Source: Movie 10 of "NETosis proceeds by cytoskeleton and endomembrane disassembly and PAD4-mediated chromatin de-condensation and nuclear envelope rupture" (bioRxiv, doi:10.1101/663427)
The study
The authors film living neutrophils from mouse and human blood, and neutrophil-like dHL-60 cells, after adding a stimulus that induces NETosis, the release of DNA from the cell as extracellular traps. They follow organelles and the cytoskeleton and test the role of the enzyme PAD4.

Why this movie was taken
It is the mouse part of the cytoskeleton description and compares two stimuli. All cells are mouse blood neutrophils (Ms PMN); no mutant is mentioned. Top row: DIC. Bottom row: spinning-disk confocal fluorescence of the same cells, in grey, at the coverslip surface (Z = 0 µm). Columns, left to right: SiR-Actin (actin filaments) with 4 µM ionomycin; SiR-Actin with 25 µg/mL LPS; SiR-Tubulin (microtubules) with ionomycin; SiR-Tubulin with LPS. The stimulus label appears when it is added; in the first frame only the LPS columns carry it. Images every 2 min; printed clock -6 to 12 min, set relative to an event in the cells, not to stimulus addition. Printed scale bar 5 µm (the legend says 10 µm).

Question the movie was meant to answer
What happens to actin filaments, microtubules and cell shape after each stimulus, and when?

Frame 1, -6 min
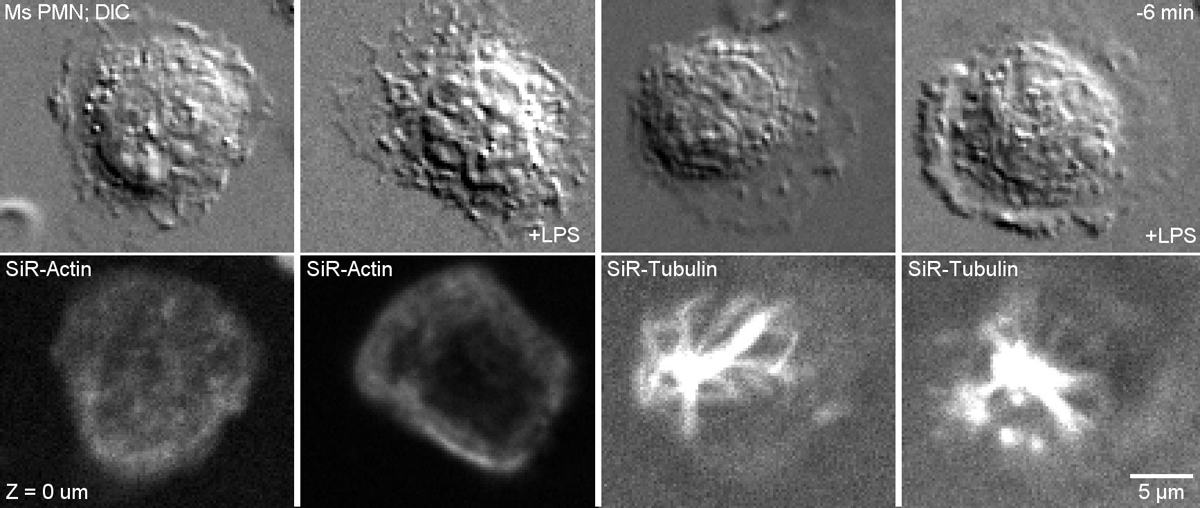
These mouse neutrophils are still intact, adherent and spread, with both filament systems assembled. At the coverslip, SiR-Actin marks a filament-rich cortex at the cell margin. One cell also has a fainter mesh across its base, while the LPS-treated cell has a ring, strongest along one flank, around an actin-poor centre. SiR-Tubulin shows microtubules radiating from a bright focus, probably the centrosome, with long curved arms in the cell due to receive ionomycin and shorter, blurrier ones in the LPS cell. DIC shows granular cell bodies with ruffled, thinly spread edges.

Normally, cortical actin supports the membrane and drives crawling and phagocytosis, while microtubules organise organelles around the lobed nucleus. To release a NET, the chromatin must decondense and get past the nuclear envelope, cytoskeleton and plasma membrane. Ionomycin carries calcium into the cell, which can activate PAD4 to citrullinate histones; LPS acts through TLR4, a more indirect route. The movie tests whether both lead to the same cytoskeletal dismantling.

Only the LPS cells are labelled as stimulated, so the ionomycin pair is the closest thing to a baseline. The actin difference between columns may be an early LPS effect or just variation between single cells in spreading and polarity.

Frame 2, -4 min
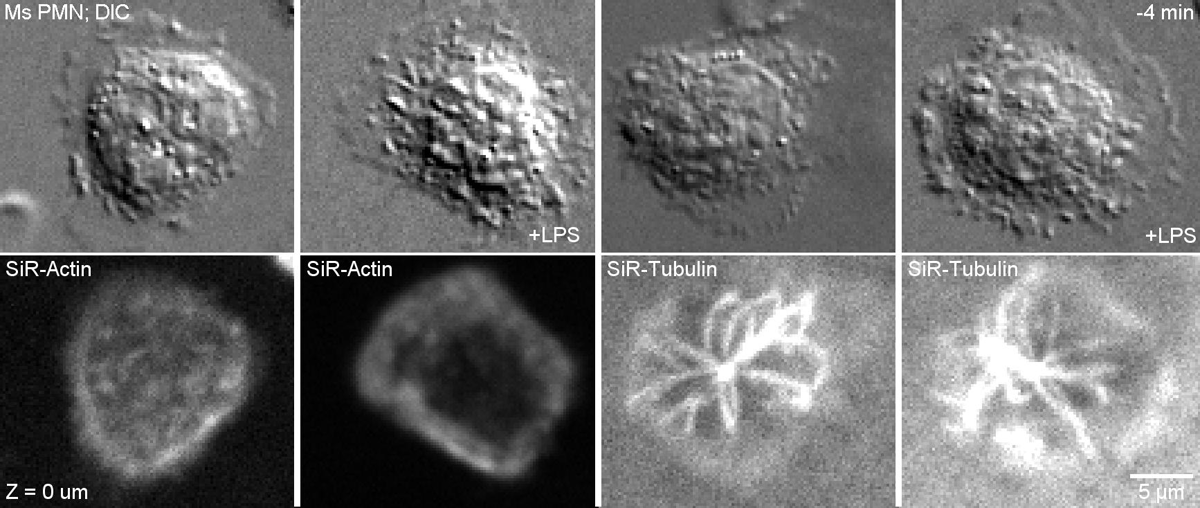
The neutrophils are still remodelling a working cytoskeleton, with no sign of dismantling yet. In both SiR-Tubulin cells, microtubules now radiate as a fuller aster across the base: the unstimulated cell shows curved arms on all sides of a compact focus, and the LPS cell has longer, more distinct ones. Microtubules can grow several micrometres in a minute, so real extension is plausible. However, the LPS cell is also flattening, its thick marginal fold giving way to thin, ruffled membrane, which would bring existing microtubules closer to the coverslip. The raised background in both panels means brightness cannot be read as more polymer.

The unstimulated actin cell has changed outline but keeps its cortex and basal mesh, as expected of a motile neutrophil. The LPS actin cell barely changes, its cortical ring intact.

The short, blurry arms noted earlier in the LPS cell therefore probably reflected its height or focus rather than microtubule loss.

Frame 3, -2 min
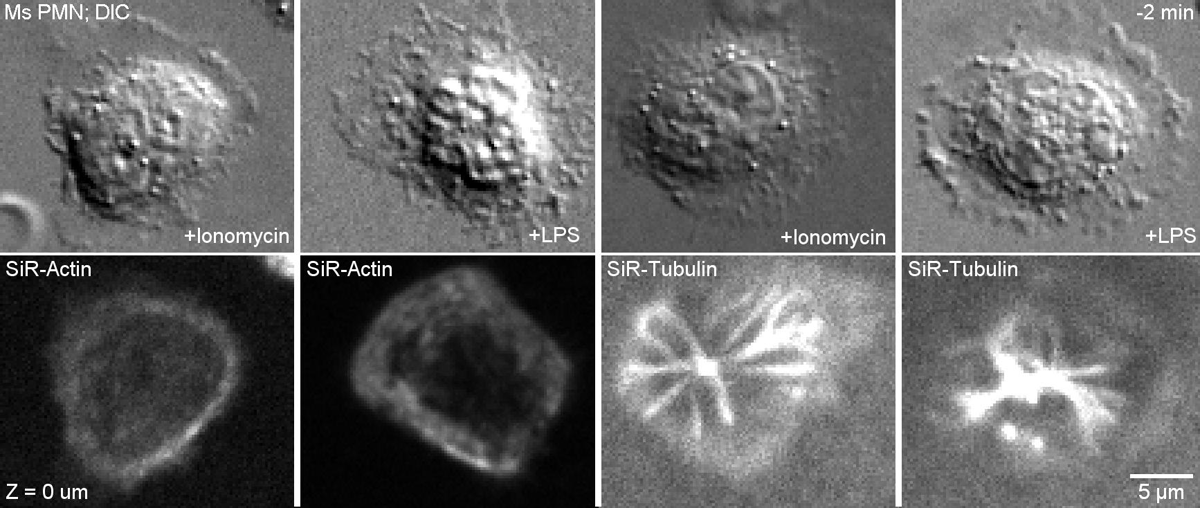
Ionomycin has now reached its two cells, and the first change is in actin. The basal SiR-Actin mesh thins while the cortical ring persists, strongest along one flank: the base falls from about 1.2 times to 0.9 times the brightness of the margin. Because this is a change relative to the cell's own margin, overall dimming cannot explain it, though a small focus shift could contribute. Calcium entry activates severing proteins such as gelsolin (PMC7948409), so early loss of the basal network is plausible. The ionomycin-treated tubulin cell still has a centred aster with long, distinct arms, so calcium has not yet collapsed its microtubules. DIC shows its granular surface smoothing and a rounded internal contour, probably a nuclear lobe, becoming clearer.

In the LPS tubulin cell, the separate arms give way to thick, shorter bundles near the centre, and its longest arm is lost from this plane. However, the array now looks much as it did at -6 min, before the fuller aster of -4 min. That is more like arms moving in and out of the coverslip plane than clear progressive retraction, although early bundling remains possible. Two bright puncta near the cell's edge, separate from the aster, are also unchanged since -6 min.

The LPS actin cell keeps its cortical ring, while its body becomes coarser and more compact above a spiky margin. All four plasma membranes look intact.

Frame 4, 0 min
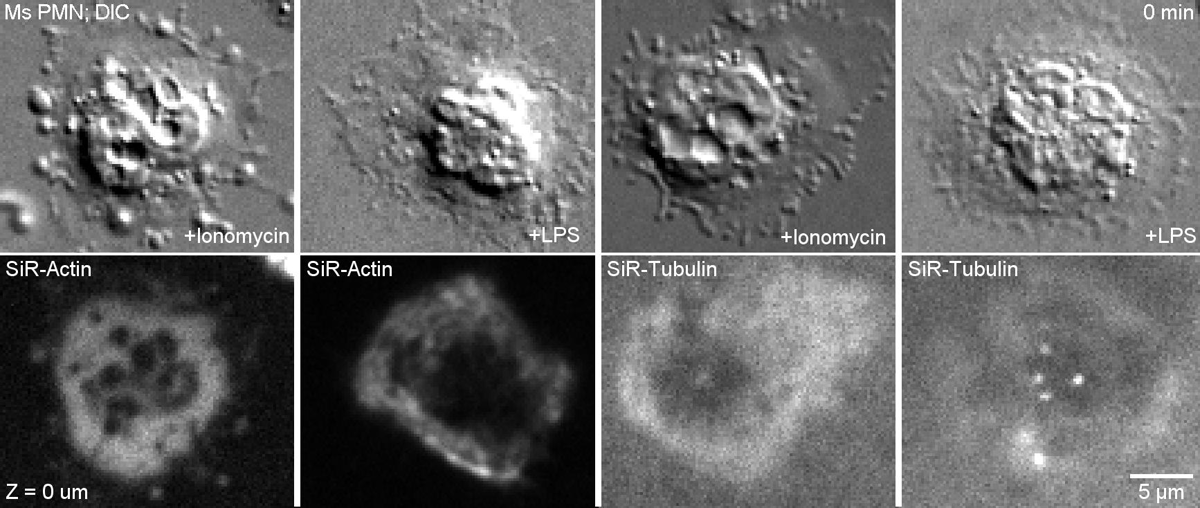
Both cytoskeletal systems now come apart within one 2 min interval, most completely under ionomycin. The ionomycin-treated actin cell loses its cortical ring and its actin-labelled base shrinks by roughly 15%. SiR-Actin becomes diffuse around several dark compartments about 1-2 µm wide. Most match crater-like bodies in DIC whose shading is reversed from that of the raised, curved body running between them. They are therefore probably fluid-filled vacuoles, and the raised body is probably the nucleus, which excludes probe less strongly. Calcium-driven severing could explain the lost cortex, though diffuse signal may include released probe. Both ionomycin cells are ringed by rounded blebs or vesicles and beaded strands, probably because the cortex no longer holds the membrane; actin was not imaged in the tubulin cell. Faint SiR-Actin spots suggest that some vesicles carry cytoplasm.

Microtubule arrays are lost under both stimuli. The ionomycin aster gives way to haze across the cell, with a faint spot in a dark hollow near the former focus. The LPS bundles vanish, leaving a few puncta near the centre. Two brighter patches near the edge lie where puncta already sat before the collapse, so they need not be microtubule remnants. Loss of every arm at once favours disassembly here over arms merely lifting.

The LPS actin cell still has a ring, patchier and more ragged, above which its body compacts without obvious large blebs. Because the clock is aligned to an event, shared timing here does not mean equal speed after stimulus.

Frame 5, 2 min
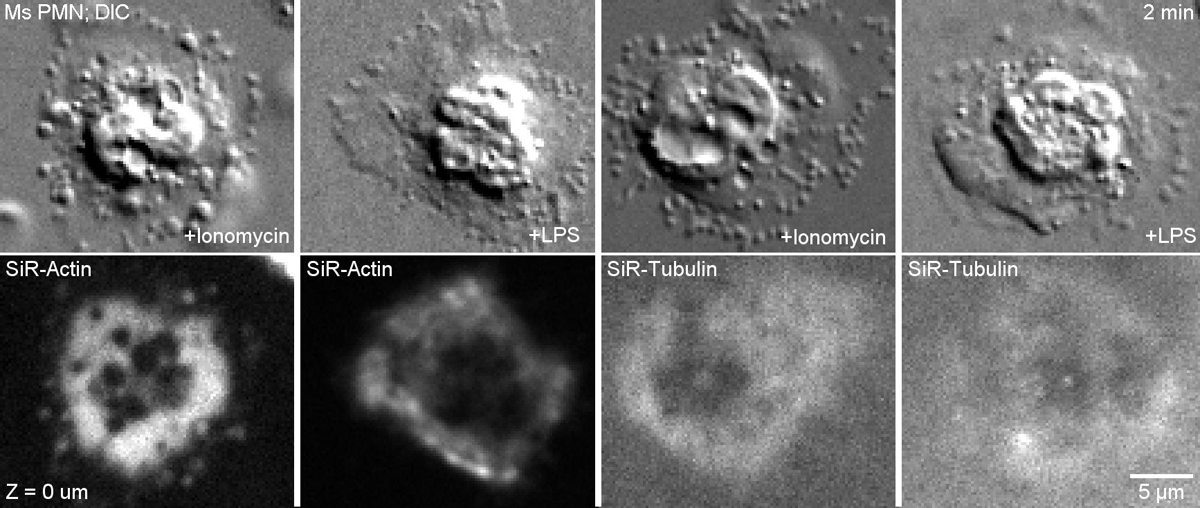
The collapse now moves from filament loss to membrane shedding. Around both ionomycin cells, the beaded strands seen at 0 min have mostly broken into separate round vesicles, as expected when membrane without actin support pinches off. More SiR-Actin spots surround the actin cell, so some vesicles probably carry actin or probe-containing cytoplasm.

In that cell the basal SiR-Actin brightens but stays diffuse, without a cortical line or mesh, as its footprint contracts a little further. This is probably not actin rebuilding; short fragments, more probe entering or the base settling closer could each explain it. The dark compartments persist and partly merge, as vacuoles would. In the ionomycin tubulin cell, two kinds of smooth body stand out in DIC. A raised dome with normal shading is probably the nucleus, while bodies beside it with reversed shading are probably vacuoles. There is no DNA label to confirm this.

The LPS actin ring blurs but does not dim, while haze begins to fill its actin-poor centre. A peripheral actin band therefore still stands in that cell. The LPS tubulin cell loses nearly all its puncta, compacts, and now shows vesicles and a broad, smooth-edged membrane bulge on one flank. Vesiculation is therefore not unique to ionomycin.

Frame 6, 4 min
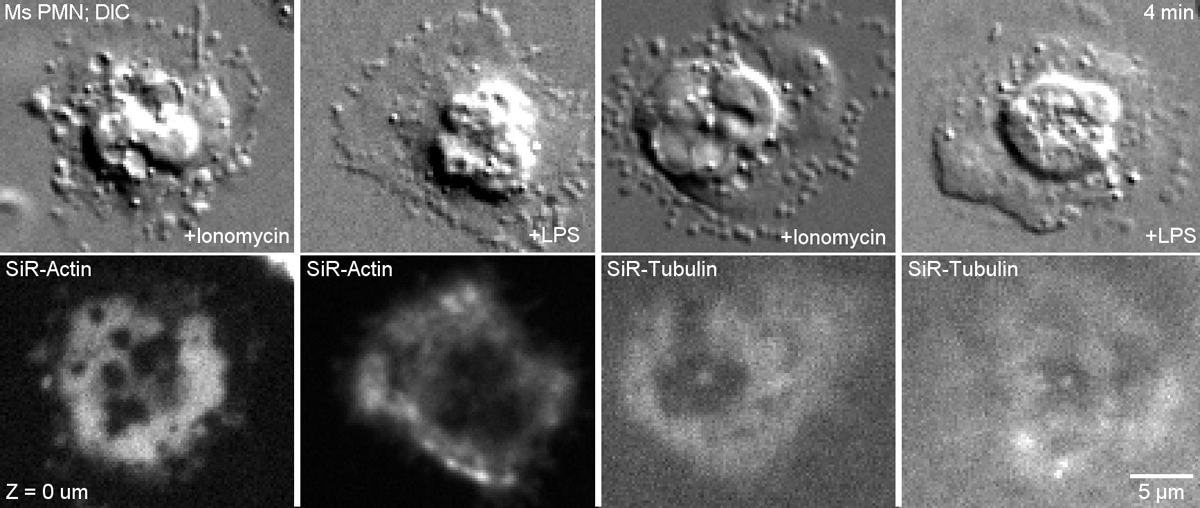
The ionomycin-treated actin cell continues to contract at its base, while no filament array is rebuilt. Its SiR-Actin dims over most of the base and a gap opens in its upper margin, while the dark compartments, probably vacuoles, keep nearly the same positions. Further severing, leakage, bleaching or focus could each explain the dimming, and its brightness alone does not report the amount of actin. The LPS actin ring is nearly unchanged, but its centre keeps filling with haze, from about 0.3 of the margin's brightness at 0 min to half now. The sharp division between peripheral actin and clear interior is thus being lost even though peripheral actin remains.

No microtubule arrays return. A faint central spot persists in both tubulin cells, possibly a centrosomal remnant. Bright patches near one edge of the LPS cell lie close to puncta present before the array collapsed.

In the ionomycin tubulin cell, the nuclear dome and neighbouring vacuole-like bodies now pack into a rounder mass, and the LPS tubulin cell's lumpy body also becomes rounder and smoother. Merging and rounding of nuclear lobes would fit the LPS change, but without a DNA label this is a guess. The LPS cell's membrane bulge persists with a more scalloped edge, so that membrane is reshaping without visibly bursting.

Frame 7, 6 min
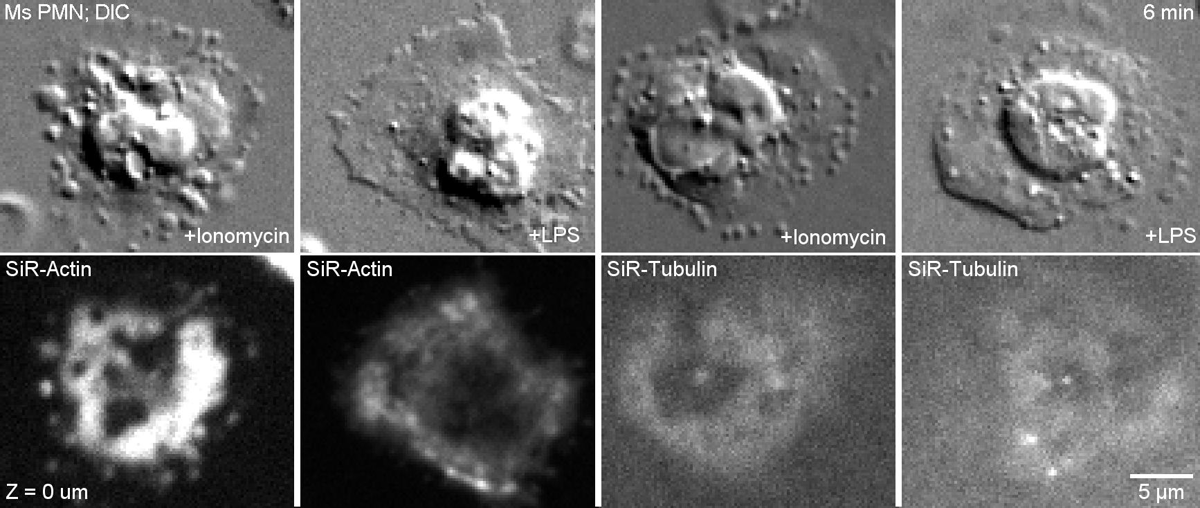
The cells are now mostly rounding, with neither filament system being rebuilt. In the ionomycin actin cell, SiR-Actin brightens again across the cell and in the surrounding vesicles, yet it stays a broad, smooth band with no cortical line or mesh. Because the signal has risen, fallen and risen again, focus, settling of the base or probe entry probably drives these swings. Its footprint tells a steadier story, having shrunk by roughly 35% since -2 min. Some dark compartments merge and one near the lower margin becomes larger and rounder, as fusing vacuoles might.

The LPS actin ring is slightly dimmer and patchier, but it survives and its footprint keeps almost its full area, while the cell body gathers into a tighter mass above it. Its centre continues to fill with haze.

Microtubules remain absent, leaving small central puncta, probably centrosomal. The LPS tubulin cell's body is rounder but no broader, about 8 µm across, and its bulge is still intact. Nuclear lobes merging into one round nucleus would fit better than swelling. In a companion movie of DNA-stained mouse neutrophils, the nucleus rounded over these minutes while its projected area fell. No DNA release can be shown here.

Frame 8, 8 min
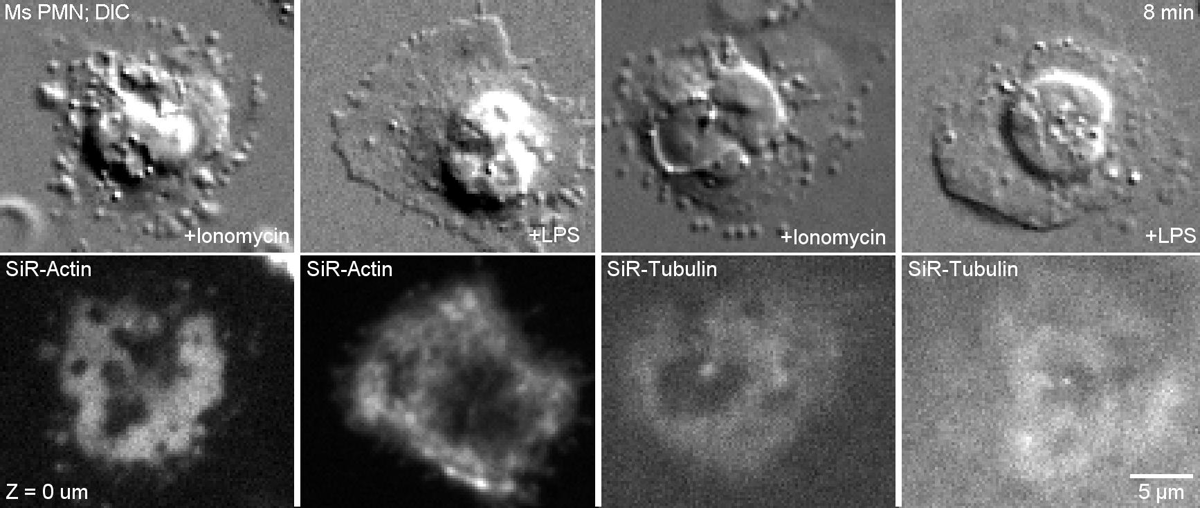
The cells continue to smooth internally while the plasma membrane relaxes, and no filament array reassembles. In the LPS tubulin cell, the body is now a smooth, nearly circular disc about 8 µm across, no larger than at 4 min, and its scalloped bulge has become a taut, angular sheet that remains unbroken. The LPS actin cell's body also loses its coarse lumps within a thin, still-spread footprint. A lobed nucleus rounding up would explain these discs; chromatin may be loosening, but expansion is not visible. In the ionomycin tubulin cell, the nuclear dome and a larger body beside it are sharply outlined and separate. The larger body's reversed DIC shading and its overlap with a hollow in the SiR-Tubulin haze make it probably a vacuole.

The ionomycin cell's SiR-Actin falls again, in its body and vesicles together, with little change in shape. A shared focus or probe effect is therefore at least as likely as new actin loss. The LPS actin ring and inner mesh persist, slightly brighter. Microtubules stay absent. Both central spots remain, probably centrosomal; the ionomycin cell's spot has shifted by nearly 1 µm and stands out more sharply, while the LPS cell's edge patches fade.

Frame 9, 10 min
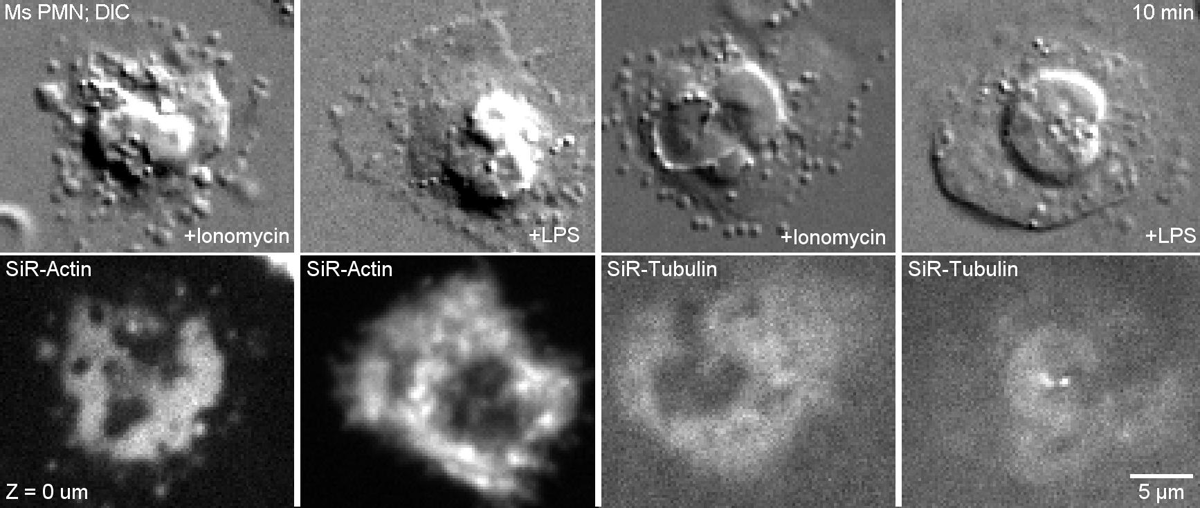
The LPS actin cell changes most, with its actin-poor centre now smaller and sharply set off from the rest of the base. SiR-Actin rises by about 70% in 2 min into a broad, patchy band around a few dark compartments directly beneath the compact body in DIC, so that body, probably the nucleus, may be pressing onto the base and excluding actin. The pattern now resembles the ionomycin cell after its collapse. Cortical fragmentation, more probe entering through a leakier membrane, or a focus change could explain it better than rebuilding, since no clean cortical line forms. In a companion movie of a human neutrophil given ionomycin, SiR-Actin likewise fell and then rose as a smooth signal around vacuoles. The LPS cell's spread membrane edge is fainter in DIC but can still be traced, so rupture is not shown.

In the LPS tubulin cell, the central spot is now two bright puncta about 1.4 µm apart, possibly a centriole pair, with no arms growing from them. Its membrane bulge rounds out, still unbroken. The ionomycin tubulin cell's spot gives way to a faint streak as haze brightens across the whole panel, so a change of focus or gain could hide it and its loss is not shown. Its nuclear dome and vacuole-like body remain separate. The ionomycin actin cell is nearly unchanged in shape.

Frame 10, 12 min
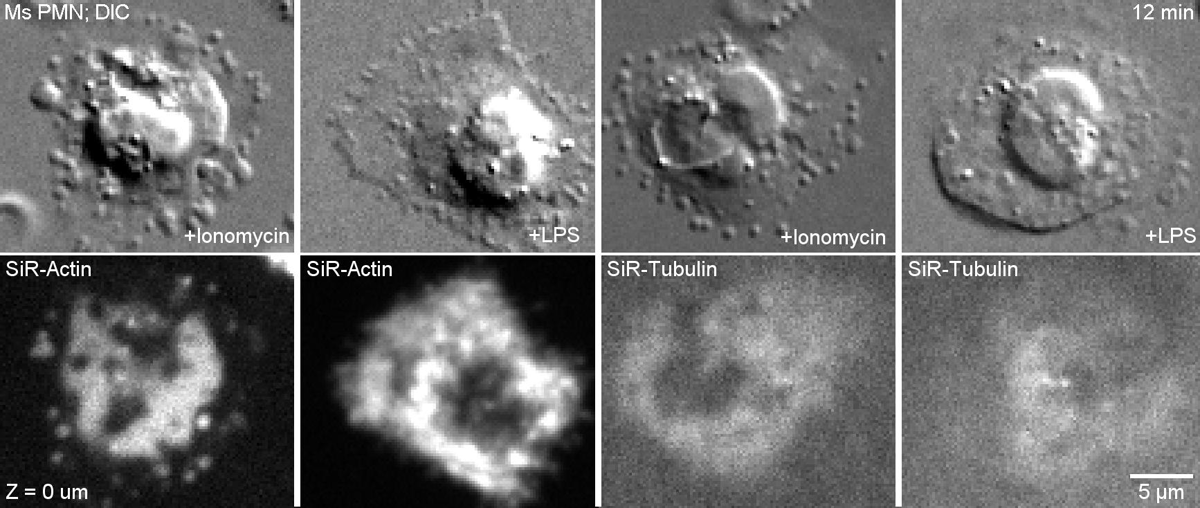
The neutrophils settle into a dismantled state, with little new movement. In the LPS actin cell, SiR-Actin brightens by about 15% more, but its patches and dark compartments stay in nearly the same places. A fixed pattern gaining signal fits more probe reaching leftover actin, perhaps through a leakier membrane, better than active rebuilding, though focus could contribute. Its angular membrane outline is still nearly continuous.

The ionomycin actin cell is ringed by vesicles mostly 1 µm across or smaller, some brighter along its lower flank. They are not measurably larger than before, so shed membrane still holds probe-containing cytoplasm but is not clearly swelling or fusing. Neither tubulin cell regrows microtubules. The LPS cell's two central puncta dim but both remain, at the same spacing, so this paired structure has lasted through two successive images. Its bulge remains unbroken and its round body has not expanded. In the ionomycin tubulin cell, the nuclear dome still sits beside the large vacuole-like body.

Both stimuli therefore end with microtubules gone, vesicles around cells and cell bodies compacted or rounded, but substantial actin signal and a broad footprint persist after LPS. With one cell per condition, that difference is tentative, and DNA release remains unseen.

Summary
A neutrophil's actin cortex supports its membrane, and its microtubules radiate from the centrosome to organise the interior; NET release requires chromatin to get past both. At -6 and -4 min all four cells are spread, with cortical actin or a microtubule aster. At -2 min, when the ionomycin label appears, that actin cell's basal mesh has thinned relative to its cortex, which persists. The LPS cell's aster is shorter than at -4 min but like that at -6 min. By 0 min ionomycin has abolished the cortical ring, microtubule arrays are gone in both tubulin cells, and the ionomycin cells shed membrane around probable vacuoles. Vesicles surround the LPS tubulin cell by 2 min. The ionomycin actin footprint shrinks by roughly 35% between -2 and 6 min, while the LPS one keeps its area. From 4 to 8 min cell bodies smooth and mostly round without visible nuclear expansion. The LPS actin ring becomes patchy as haze fills its centre, then brightens without reorganising at 10 and 12 min. No microtubule array regrows.

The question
The movie answers partly. Under ionomycin, actin reorganises first (basal mesh at -2, cortex by 0 min); microtubules disappear by 0 min and vesicles separate by 2 min. Under LPS, microtubules are lost between -2 and 0 min, while peripheral actin changes slowly and signal persists to 12 min. Cell bodies then round (4 to 8 min). Comparing -2 with 0 and 4 min shows this best. The ionomycin response follows labelled addition within a few minutes; LPS delay cannot be read, because the clock is event-aligned. Actin and tubulin were filmed in different single cells and only at the coverslip, so their order, and the stimulus difference, remain tentative. DNA release is not shown. In a companion movie of DNA-stained mouse neutrophils, the nucleus rounded with a smaller projected area over these minutes under both stimuli and spread out only later, so the rounding here need not mean swelling.

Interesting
1. SiR-Actin roughly doubles in the LPS cell between 8 and 12 min while its patches barely move. A leakier membrane may admit more probe to leftover filaments; moderate confidence against organised rebuilding, low on mechanism. Test with LifeAct-GFP, a dextran entry assay and z-stacks.

2. A small spot outlasts the microtubules in both tubulin cells. After LPS it is a pair of puncta about 1.4 µm apart at 10 and 12 min; after ionomycin it is hidden or lost in haze by 10 min. Centrioles resist treatments that disassemble cytoplasmic microtubules (PMC12704290), and in PMA-stimulated human neutrophils tubulin also collapses to centrosome-like dots (PMC6138659). Moderate confidence; test with centrin-GFP or pericentrin staining and three-dimensional imaging.

3. Dark compartments appear in the ionomycin actin cell as its cortex is lost, and later merge. Most match DIC bodies with reversed shading, so I am fairly sure they are vacuoles rather than nuclear lobes, but unsure of their origin. Vesicles outside carry SiR-Actin without clearly enlarging. Test with DNA, ER and membrane dyes, a fluid-phase tracer and faster imaging; removing external calcium would test whether calcium entry drives vacuoles and shedding.

